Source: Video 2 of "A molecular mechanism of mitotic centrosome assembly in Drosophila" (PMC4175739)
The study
The authors use live imaging, photobleaching (FRAP) and mutants in Drosophila to ask how the pericentriolar material (PCM), the protein matrix around the centrioles, is built as centrosomes prepare for mitosis. DSpd-2 and Cnn are two centrosomal proteins implicated in this.

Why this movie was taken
It combines FRAP with super-resolution 3D-SIM in living syncytial embryos to look at each protein at a centrosome in finer detail than the spinning disk confocal allows. Left panel (A): DSpd-2-GFP, in embryos from dspd-2 mutant mothers. Right panel (B): GFP-Cnn, in embryos from cnn mutant mothers. In each, the GFP fusion replaces the normal protein and is shown in white on black. Images are maximum intensity projections. Each panel has its own clock, top right, with bleaching at t = 0: A runs from -30 s to 450 s, B from -60 s to 480 s. No scale bar is visible in the frames seen.

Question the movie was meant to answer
After bleaching, where in the centrosome does fluorescence of each protein return, in what shape, and how does its distribution change with time?

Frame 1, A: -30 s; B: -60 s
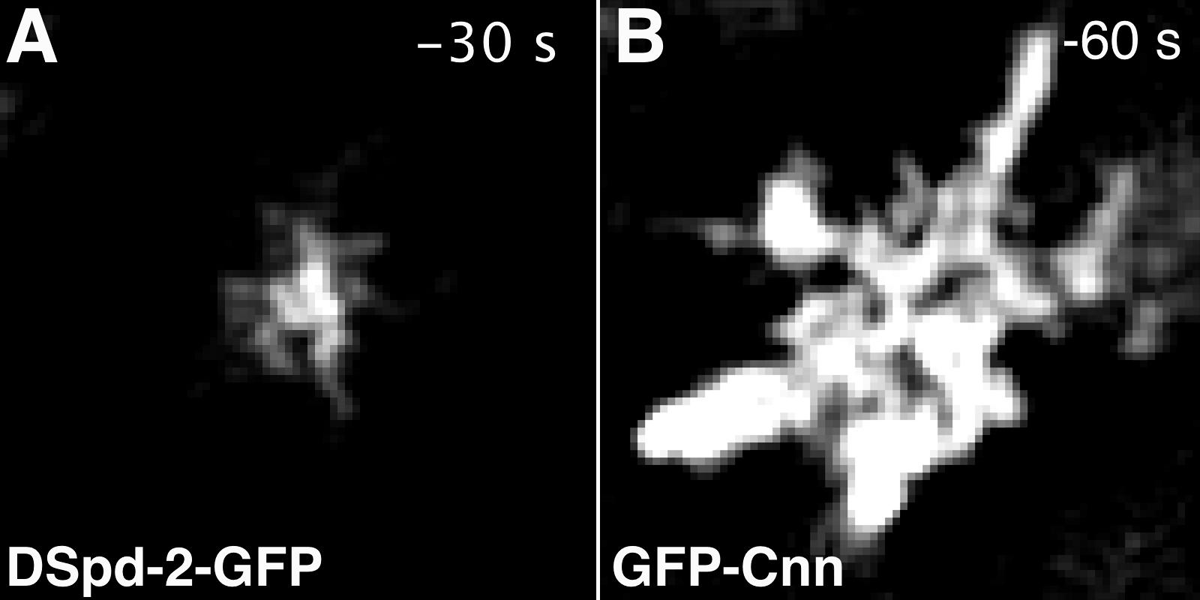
Each panel shows one centrosome in a living syncytial fly embryo, where nuclei divide rapidly in a shared cytoplasm. At its heart sits a centriole pair, unlabelled here. Around the mother centriole, DSpd-2 and Cnn help build the pericentriolar matrix, which holds γ-tubulin complexes and other factors that nucleate and organise microtubules for the spindle. Earlier work shows that Polo kinase phosphorylates Cnn and promotes its assembly into a scaffold.

Both centrosomes are still unbleached, so the frame shows where each protein has accumulated, but not where or when it was added. DSpd-2 forms a compact, brighter core with short, faint projections, while Cnn forms an open, branching network with gaps and thick arms reaching much further out. Those arms are probably the "flares" known from fly embryos, which depend on microtubules. Much of the Cnn signal is saturated and the panels may be scaled differently, so brightness says little about relative amounts.

Bleaching will darken the resident molecules without removing them, so returning fluorescence will mark newly arrived protein. Exchange throughout the matrix should restore the whole network together, whereas incorporation near the centriole followed by outward movement should restore the centre first and the periphery later.

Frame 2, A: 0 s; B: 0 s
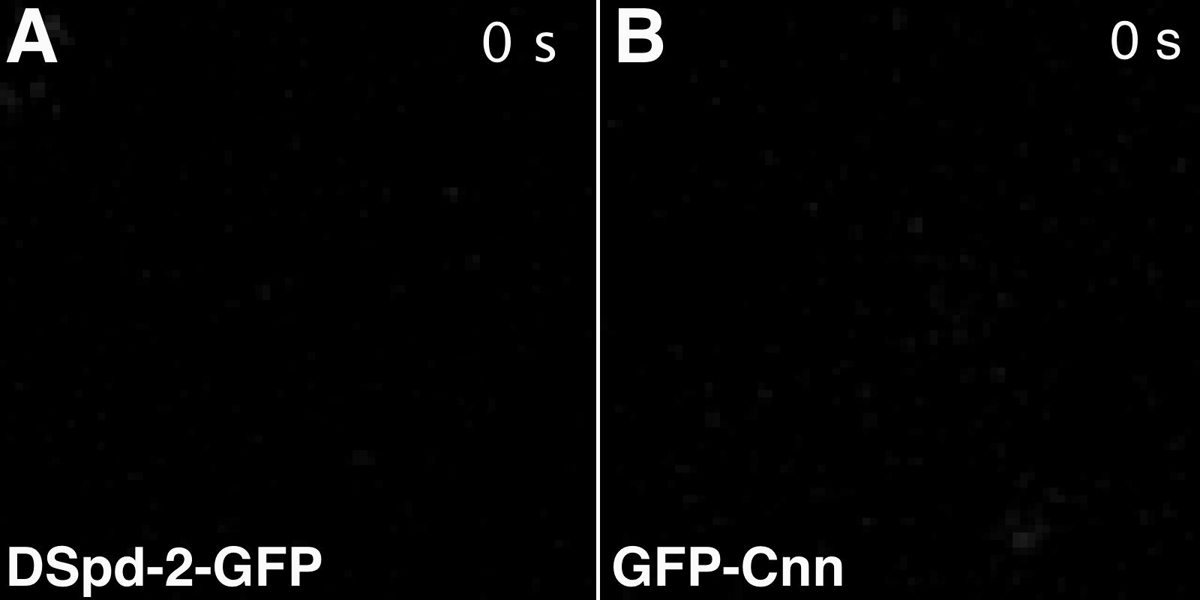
The laser has switched off the GFP on nearly all resident DSpd-2 and Cnn at these two centrosomes, leaving only faint specks at about noise level. The matrix itself is presumably still in place and still organising microtubules. Losing an entire Cnn network by disassembly in a minute, together with DSpd-2 in a separate embryo at exactly the bleach time, would be a very unlikely coincidence.

The bleach reached Cnn's outermost arms as well as its centre, so no bright reservoir remains in the visible matrix to spread back inward. Any substantial recovery must therefore come from outside it, most probably from unbleached protein in the shared cytoplasm, which diffuses in and binds. Neither protein yet shows a recognisable site of return, so this frame cannot distinguish incorporation at the centre from exchange throughout the matrix. It provides the dark baseline against which the first new molecules to bind will stand out.

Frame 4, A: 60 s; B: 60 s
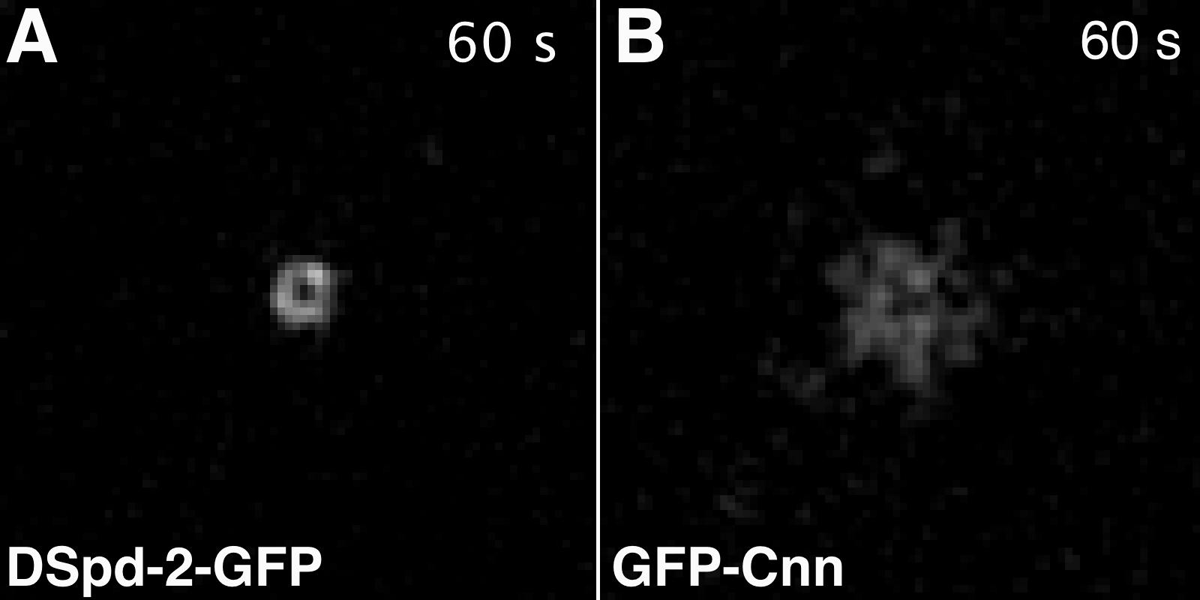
New DSpd-2 is binding close around the centriole. It came back by 30 s as a small hollow ring, which was brighter and slightly uneven by 60 s, while the matrix beyond it stayed almost dark. The ring probably encircles the wall of the unlabelled mother centriole, where Asl is known from other work to help recruit DSpd-2. This argues against DSpd-2 exchanging evenly throughout the matrix, although sparse exchange further out could be too dim to detect.

New Cnn also appears mainly in the inner matrix, around a dim central gap, but as a broader, ragged patch with short arms. Most of its former outer network remains dark, with only faint patches. By 60 s some Cnn has probably already moved outward from sites near the centriole, but direct binding within the inner scaffold would look similar. Cnn has no earlier recovery image here, so whether it too began as a ring is unknown.

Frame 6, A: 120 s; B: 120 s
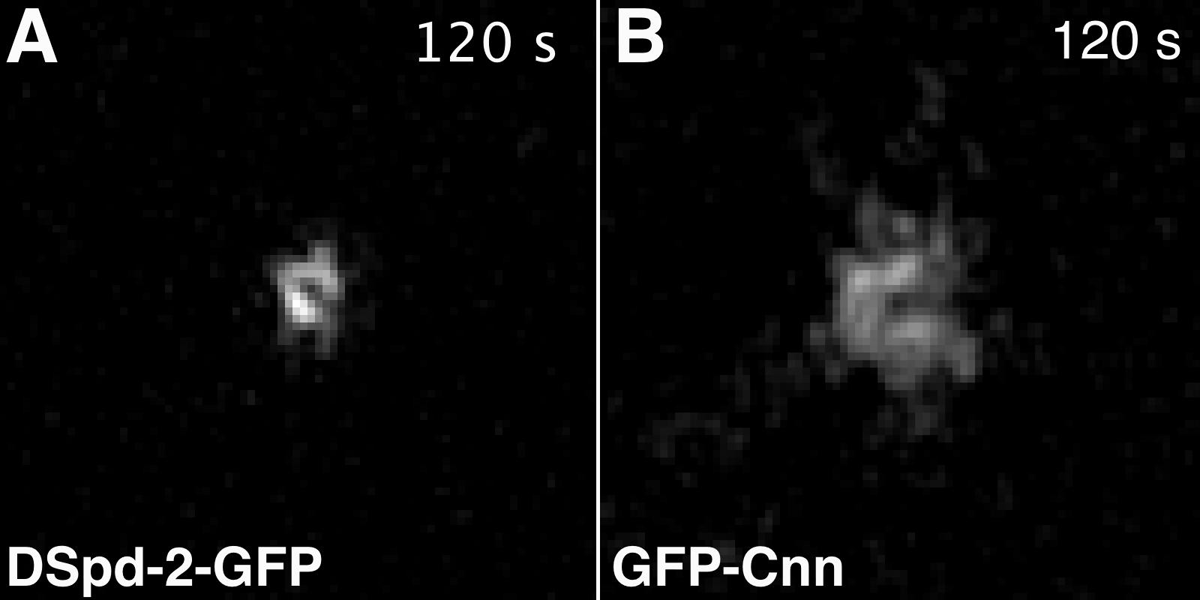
DSpd-2 keeps binding around the centriole while some of the new protein begins to lie further out. Its compact ring persists, but a first dim fringe lay just outside it by 90 s, and by 120 s short projections extend into the surrounding matrix, which had been almost dark at 60 s. This order, ring first and fringe later, fits DSpd-2 joining at the centriole wall and then moving outward, though late, weak binding just outside the wall is not excluded. The brightest part of the ring shifts from image to image, so it probably does not mark a fixed loading site.

New Cnn has accumulated strongly in the inner matrix, brightest around the dim central gap, with thicker arms and faint strands reaching well beyond it. That gradient supports incorporation near the centre followed by outward spread through the scaffold. The outermost strands could be newly arrived Cnn carried out along flares, probably with help from microtubules, or a little binding directly to old outer scaffold. With a minute between Cnn images, individual strands cannot be followed outward.

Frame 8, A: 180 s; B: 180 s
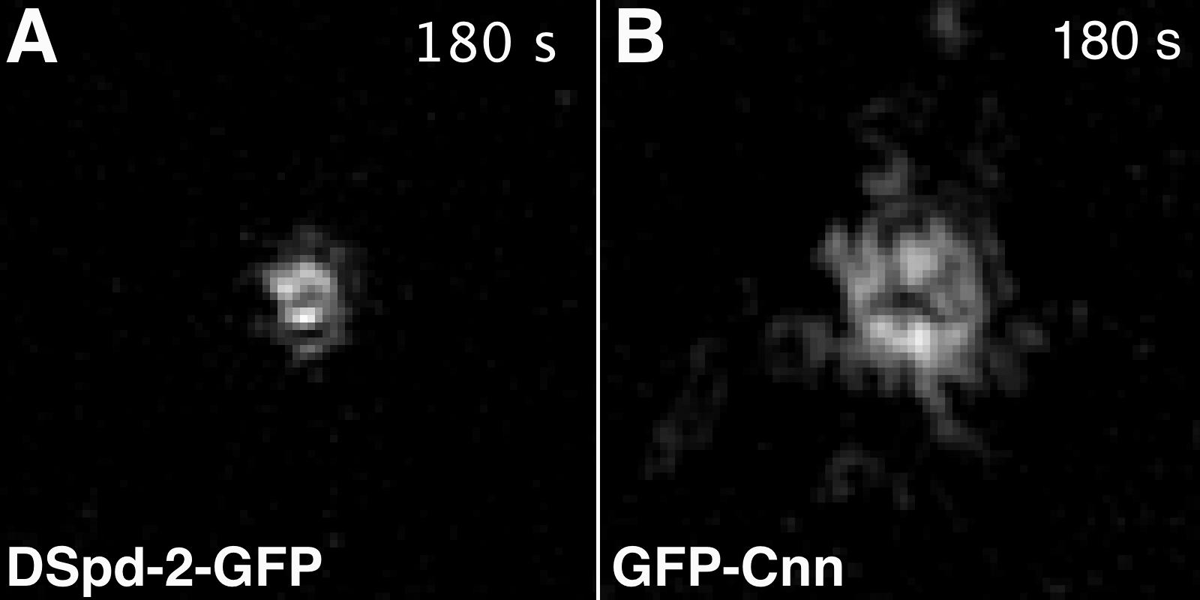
DSpd-2 is still concentrated around the centriole, and the newer protein outside the ring keeps increasing. The short projections seen at 120 s were less distinct at 150 s, when DSpd-2 again formed a neat ring, but a faint surround with slightly more protein than before had taken their place. By 180 s that halo lies on several sides of the ring. A halo that grows over three successive images fits a slow spread from the wall into the matrix, although weak binding just outside the wall would also build up gradually.

New Cnn now fills a larger, rounder inner matrix that is also brighter beside the central gap, as expected if loading near the centriole continues while earlier arrivals spread. One tapering arm joins this matrix, whereas several outer patches look detached and lie in different places than at 120 s. Flares are probably being remodelled by microtubules, perhaps shedding pieces, though thin connections could be too dim to see and local binding to old scaffold remains possible.

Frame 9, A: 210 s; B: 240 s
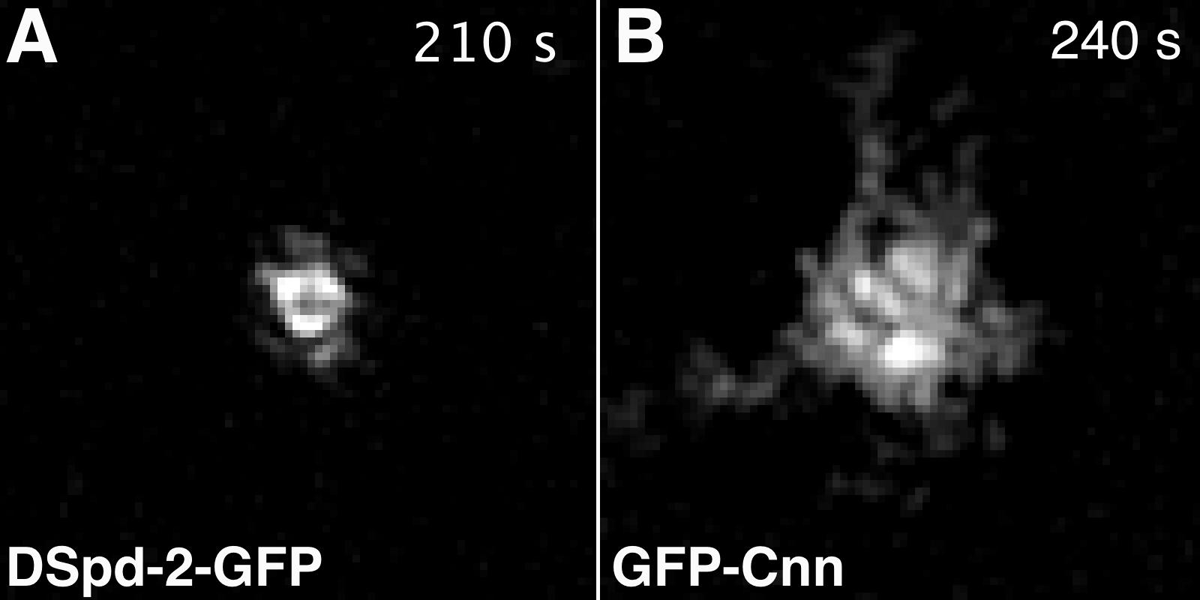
DSpd-2 keeps loading around the centriole: its ring is brighter and almost closed around a dim centre at 210 s. The halo has persisted from 180 s and brightened roughly in step with the ring. It now lies patchily on most sides, but reaches barely further out. Continued filling of the surround modestly favours slow outward spread, though weak binding just outside the centriole wall would look similar, and a change in focus could have brightened ring and halo together.

New Cnn is populating more of the scaffold. By 240 s the inner matrix is a meshwork of bright clumps and gaps, with long flares running outward. Two flares now extend from the inner matrix near where patches lay at 180 s, so some of those patches were probably dimly connected all along, weakening the earlier suggestion of shedding. The tapering arm seen then is no longer recognisable, consistent with flares being remodelled within a minute, probably by microtubules. The central gap is less distinct and the brightest clump lies to one side, perhaps because Cnn spreads unevenly, or because the projection overlays matrix above or below the centriole.

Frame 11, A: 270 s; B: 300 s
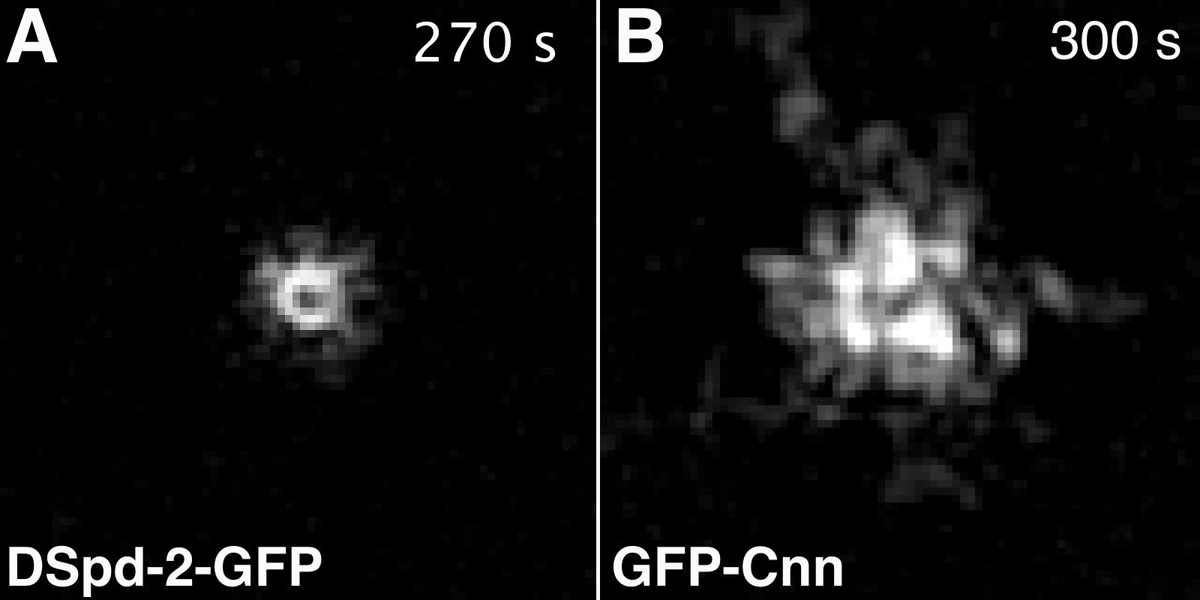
New DSpd-2 is spreading more convincingly from the centriole into the surrounding matrix. The halo already lay patchily on most sides at 240 s, and by 270 s it holds more protein and reaches further, with short projections extending beyond its extent at 210 s. The ring stays much the same size and has not brightened since 210 s, so the matrix is not simply inflating a labelled shell. More likely, loading at the centriole wall is now roughly balanced by molecules moving out, though loss to the cytoplasm together with slow binding just outside the wall remains possible.

Cnn has built up further in the inner scaffold, where saturated clumps lie on several sides of a small central gap that is distinct again. The one-sided clump at 240 s was therefore probably transient or a projection effect. Flares have been reshaped: one long arm has faded to a thin strand, another now lies at a new angle with a brighter bead along it, and a beaded stretch lies beyond the inner matrix on a further side, joined to it by dim signal. This fits pulling on flares by microtubules.

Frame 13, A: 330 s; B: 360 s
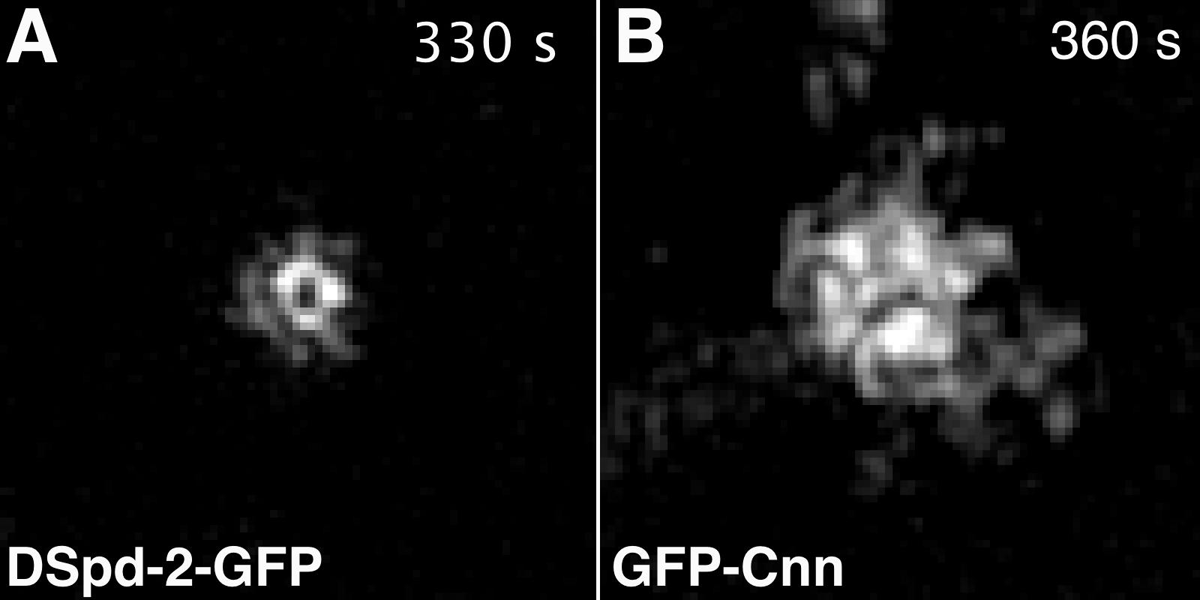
DSpd-2 is still maintained at the centriole wall, where its ring remains sharp around a dim centre, and the protein that has spread beyond it is held there. At 300 and 330 s the halo contains at least as much protein as at 270 s and reaches about as far, but it is uneven: at 330 s it is strongest on one side, where part of it looks like an arc separated from the ring. The outward advance has therefore paused rather than reversed, perhaps because arrival in the matrix is nearly matched by loss to the cytoplasm.

Cnn now occupies the inner scaffold more evenly. The large saturated clumps have given way to a looped meshwork, with one bright mass still beside a curved gap. Redistribution outward could do this, though imaging-induced bleaching or a change in focus could also lower the peaks. On one flank, a broad branched extension has replaced the beaded stretch. The long flare with the bead has been replaced by separate patches far out, so it may be breaking up. Other work shows Cnn flares travelling along microtubules and detaching from the centrosome periphery (PMC3988887), but a dim link could remain here.

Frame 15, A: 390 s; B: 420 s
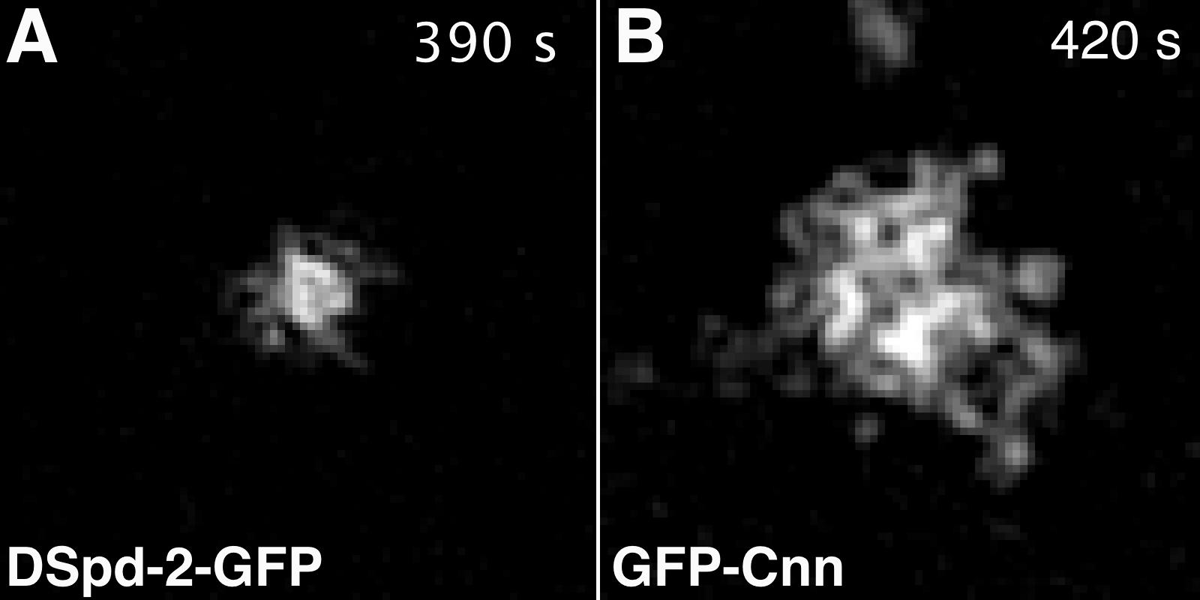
DSpd-2 is still concentrated at the centriole, but its ring loses definition, becoming broken and slanted at 360 s and a nearly filled, compact patch at 390 s. The centriole has probably tilted or shifted in depth, so that the projection no longer looks down its axis. DSpd-2 moving into the centriole's interior is less likely, and weaker signal degrading the reconstruction is also possible. Protein beyond the patch still reaches about as far as at 330 s and now includes short, thin projections, so DSpd-2 remains spread through the nearby matrix even while the ring is unclear.

Cnn remains spread through a large meshwork, brightest in its inner part. The branched extension on one flank now forms a loop with a beaded tip, while a rounded patch where a short arm lay at 360 s is still joined to the matrix by dim signal. The long flare that was fragmenting at 360 s has left a bright piece far out, now separated from the matrix by a wide, dark gap. This piece has probably been shed, although a connection above or below the imaged depth cannot be excluded. Several small gaps now pierce the meshwork, so the earlier curved gap cannot securely mark the centriole.

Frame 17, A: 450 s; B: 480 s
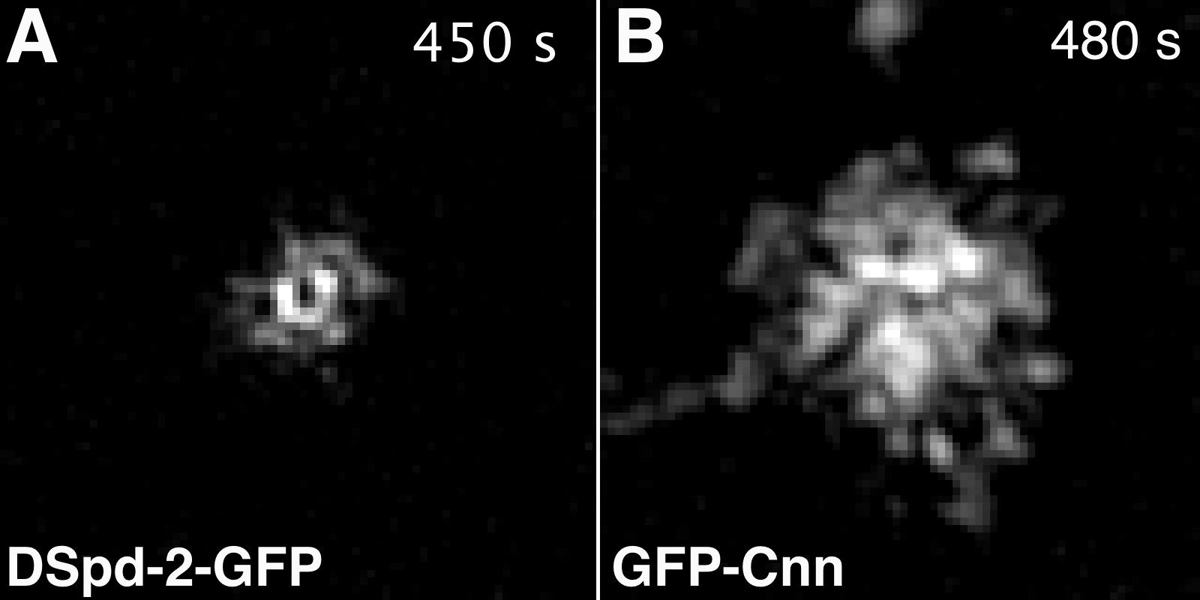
DSpd-2 still has its main site at the centriole wall eight minutes into recovery: the ring was hollow again by 420 s and is sharp around a dim centre at 450 s. So quick a return supports a passing tilt, focus shift or reconstruction lapse at 390 s, not DSpd-2 filling the centriole. The halo is now wider and holds more protein than at any earlier time since the bleach, including an arc set off from the ring. About half of the new signal lies beyond the ring, against about one-seventh at 60 s, while the ring itself has not brightened since 210 s. This favours loading at the wall and outward movement, though weak local binding is not excluded.

Cnn now occupies a broader scaffold, with bright masses inside and many dimmer pieces around its edge. The loop on one flank has been remodelled into brighter beads joined by dim signal, and a long thin flare runs out where only faint patches lay at 420 s, probably drawn out along microtubules. The piece left by the earlier long flare is still isolated far out across a dark gap, which strengthens the case that it was shed. New Cnn thus ends far beyond its early inner patch, as outward flux predicts, but a minute between images leaves its route unproven.

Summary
A centrosome organises microtubules through a protein matrix built around its mother centriole, and these two centrosomes, from separate embryos, keep adding DSpd-2 or Cnn throughout the movie. Before bleaching, DSpd-2 forms a compact core with short projections, while Cnn forms a branching scaffold with thick arms. At 0 s bleaching silences nearly all resident GFP, so later signal marks new molecules, probably from the cytoplasm. By 30 s DSpd-2 returns as a small hollow ring, probably encircling the mother centriole wall. A dim fringe appears outside it by 90 s and grows, with a pause around 300–390 s, until about half of the signal lies beyond the ring at 450 s. The ring stays much the same size and stops brightening after 210 s, apart from a brief loss of definition around 360–390 s. By 60 s Cnn returns as a ragged inner patch. It fills a larger meshwork with long flares by 240 s and a broad scaffold with peripheral beads by 480 s. One flare fragments at 360 s and probably sheds a piece by 420 s. Probably both proteins load centrally and move outward, with microtubules reshaping the Cnn flares.

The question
The movie answers most of it. DSpd-2 returns as a ring close around the centriole (30–60 s), with the matrix beyond almost dark. Cnn also returns centrally, but its first image, at 60 s, is already a broad patch, so whether it began as a ring is unknown. Over time DSpd-2 gains a patchy, gradually widening halo (90–450 s): the radius holding four-fifths of its signal grows about 1.7-fold. Cnn spreads through a much larger network (120–480 s), and the share of its signal in the inner region falls from about two-thirds to a half. Centre first and periphery later argues against even exchange, which would restore the full width at once, as AurA does in the study's companion recording. Outward flux fits best but is not proven here, because individual molecules cannot be followed and delayed local binding would look similar. Other work supports it: photoconverted Cnn moves from centre to periphery (PMC3988887), and single Spd-2 molecules bind near the mother centriole and leave further out (PMC11804907).

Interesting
First, DSpd-2 returns as one ring, although a centrosome normally contains two centrioles. Probably only the mother loads DSpd-2: in fly embryos new Sas-4, which goes to the daughter, recovers outside the Spd-2 ring (PMC4631861). I am fairly confident, though no centriole marker is present here. Repeating the bleach with mother and daughter markers would test it at this centrosome.

Second, Cnn's thick, saturated outer arms are not rebuilt by 480 s; the new flares are thinner and beaded. Flares may mainly carry older Cnn: in earlier photoconversion work, Cnn marked at the centre was absent from flares at first and appeared in them minutes later (PMC3988887). My confidence is moderate, because bleaching during imaging, saturation and cell-cycle changes could contribute. Photoconversion at this resolution would show how old and new Cnn are arranged, and removing microtubules would test whether they draw out and shed these flares.

Third, part of the DSpd-2 halo forms an arc set off from the ring at 330 and 450 s. Released DSpd-2 might collect on a distinct scaffold layer; my confidence is low, as noise or reconstruction could create the gap. Two-colour imaging with Cnn, faster and over many centrosomes, would test it.

